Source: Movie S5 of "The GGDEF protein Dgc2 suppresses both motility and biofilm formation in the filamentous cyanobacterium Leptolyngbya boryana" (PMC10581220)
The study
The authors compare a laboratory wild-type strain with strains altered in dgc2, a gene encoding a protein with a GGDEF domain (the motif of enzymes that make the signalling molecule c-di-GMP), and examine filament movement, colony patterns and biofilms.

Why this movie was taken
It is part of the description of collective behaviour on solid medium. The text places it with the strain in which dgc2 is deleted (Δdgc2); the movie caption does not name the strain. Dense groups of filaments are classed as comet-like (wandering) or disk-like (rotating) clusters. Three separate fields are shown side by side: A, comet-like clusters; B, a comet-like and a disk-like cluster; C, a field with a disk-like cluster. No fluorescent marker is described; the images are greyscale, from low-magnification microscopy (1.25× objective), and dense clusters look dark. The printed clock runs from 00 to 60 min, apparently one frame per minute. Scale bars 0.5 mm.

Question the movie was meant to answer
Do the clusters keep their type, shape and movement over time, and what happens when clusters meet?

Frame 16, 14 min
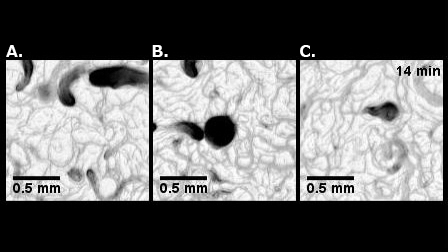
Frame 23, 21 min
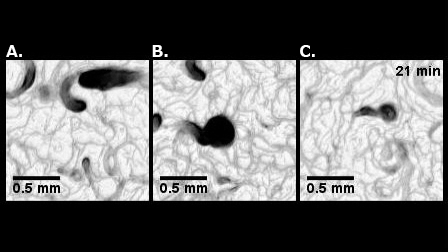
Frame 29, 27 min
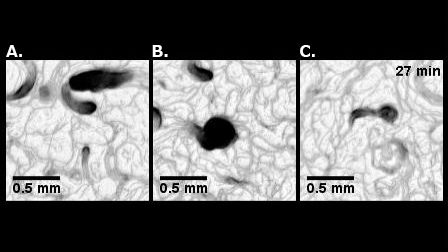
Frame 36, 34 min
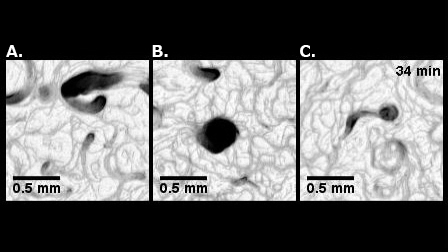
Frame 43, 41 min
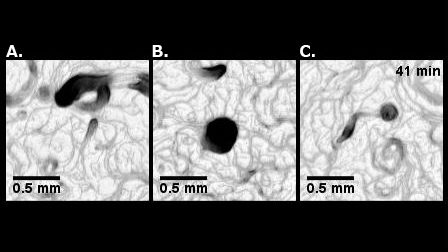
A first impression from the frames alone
A small ring-like cluster falls apart as a comet passes, and a new ring or hook forms about 0.3 mm away. Frames: the small round cluster holds its place for about 12 min. It then smears and breaks up between about 14 and 23 min, while the small comet from the pale ring passes close beside it. Faint fragments shift away from it. A dense spot condenses about 0.3 mm off at 27-34 min and becomes a small ring or hook by 37-41 min. Inference: the same filaments may have dispersed, travelled as a stream and curled up again, since 0.3 mm in about 20 min is close to gliding speed. If so, circling can be lost and regained, and a near pass may trigger the loss. The notes mention only the later condensation. Identity through the faint stage is not proven.

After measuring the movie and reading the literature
Tiny spinning filament disk unwinds and re-coils nearby
In one event, a small stationary knot of gliding cyanobacterial filaments, about two hours old, unwound into a stream that travelled about 0.3 mm and curled into a new ring; another cluster glided past just as it began, but whether that caused it is not settled.

What cannot be shown comes first: the cause. One event cannot show that a passing comet made the disk open, a size-matched rate comparison was not run, and the original disk's rotation sense is unresolved (p=0.29).

The strain without Dgc2 glides, and its filaments gather into wandering comets and rotating disks. In the lower part of field A a small disk disappears and a ring forms to its left. That the first became the second holds for this single case. An arm leaves the upper-left side from frames 12-13 and its tip advances without a break to the new site. Over frames 17-26 it travels at 19.5 um/min, the speed of the neighbouring comet (19.0) and of single filaments in the paper (about 20). The old site empties as the new one darkens. The head then curls and circulates clockwise, about one turn in 20 min. Identity of individual filaments is inferred.

The long movie S3B contains the same field. There the disk forms at about 155-165 min and stays put until about 270 min. The second ring is opening again by about 315-330 min.

Evidence on the trigger is mixed. Of seven small disks in S3B that unwound, five had no dark cluster within 175 um in the preceding 20 min, and three surviving small disks tolerated clusters within 150 um. But the survivors are darker, so poorly matched. Against my reading, this disk had no cluster within 150 um in 38 earlier frames and opened at the first such approach; a second disk did the same. Across the seven, close frames were 1 of 242 earlier and 6 of 63 at the end. In S5 the arm appears on the far side about 4 frames before the edges abut at frames 16-17, and no fusion follows. I leave the near pass at 35-40%.

Re-coiling was seen in 1 of the 7; the other six were followed to 96 min without a new ring nearby. So reversible circling is not shown to be general.

The paper describes this class of event: in Movie S5C comets slip out of a disk and form a new small closed orbit, and elsewhere disks collapse after collisions or clockwise rotation. Fig. S6C prints this cluster at 0, 30 and 60 min without comment. Pseudanabaena shows changes in both directions. What is added is one traced, complete emptying and re-coiling, ending in the rarer clockwise sense: a new case of a known kind.

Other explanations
1) The near pass triggers the opening: about 35-40%. For, and against my preferred reading: this disk had 0 of 38 earlier frames with a cluster within 150 um (closest 213 um), and opened at the first such approach; the disk at x552,y97 likewise (0 of 40 earlier frames, then 148-78 um). Over the 7 disks, frames within 150 um were 1 of 242 earlier and 6 of 63 in the last 20 min, all 6 from those two disks. The second ring also opens beside a comet. Against: 5 of 7 opened without one, the arm appears on the far side before the edges abut, and the survivors tolerated close clusters. Onsets were set by eye and this case was chosen because a comet passed, so no p-value is given. 2) The new ring is made by filaments arriving by another route: about 8%. A separate dark cluster lies below at f34-62 and touches the ring from about f46, but the ring head is traced to the disk before then. 3) Focus or display artefact: under 2%. 4) A turn to clockwise rotation before opening, as the paper reports for a larger disk (Movie S6C): cannot be tested, old rotation unresolved.

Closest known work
PMC10581220 (source, opened) is nearest: disk to comet to new closed orbit in S5C; collision-related collapse in S9B/S7. Differs: there a larger disk sheds part of itself and a disk remains; here a small disk empties completely. PMC8365994 (Pseudanabaena NIES-4403, opened, keyword passages): a minor fraction of rotating clusters revert to comets, comets enter circular orbits by self-following, and clusters decay after collisions; in the passages read, no single cluster is followed through loss and regain of circling. PMC5072692 (Paenibacillus NAIST15-1, opened, keyword passages): moving colonies spiral and then become static. PMC12956854 and PMC11578882: abstract openings only, not opened. Left as new: one traced case of complete emptying and re-coiling, into a clockwise ring.

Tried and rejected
Old-disk rotation by angular correlation in S5 and S3B: unresolved (p=0.29), although the same measure resolves the new ring. Automatic disk tracking in S3: swamped by text, debris and drifting disks; used only to find cases in panel B. Distance to the nearest dark cluster before opening, 7 unwinding and 3 surviving disks: undecided; it weakens my first view that the pass is mere coincidence. It sees only dark clusters (threshold 130), so faint streams are missed. Search for re-coiling in the 6 other unwinding disks, followed to +96 min: none seen. Not run: a size-matched rate comparison of near-passed and isolated small disks; it needs more disks and full frame rate.

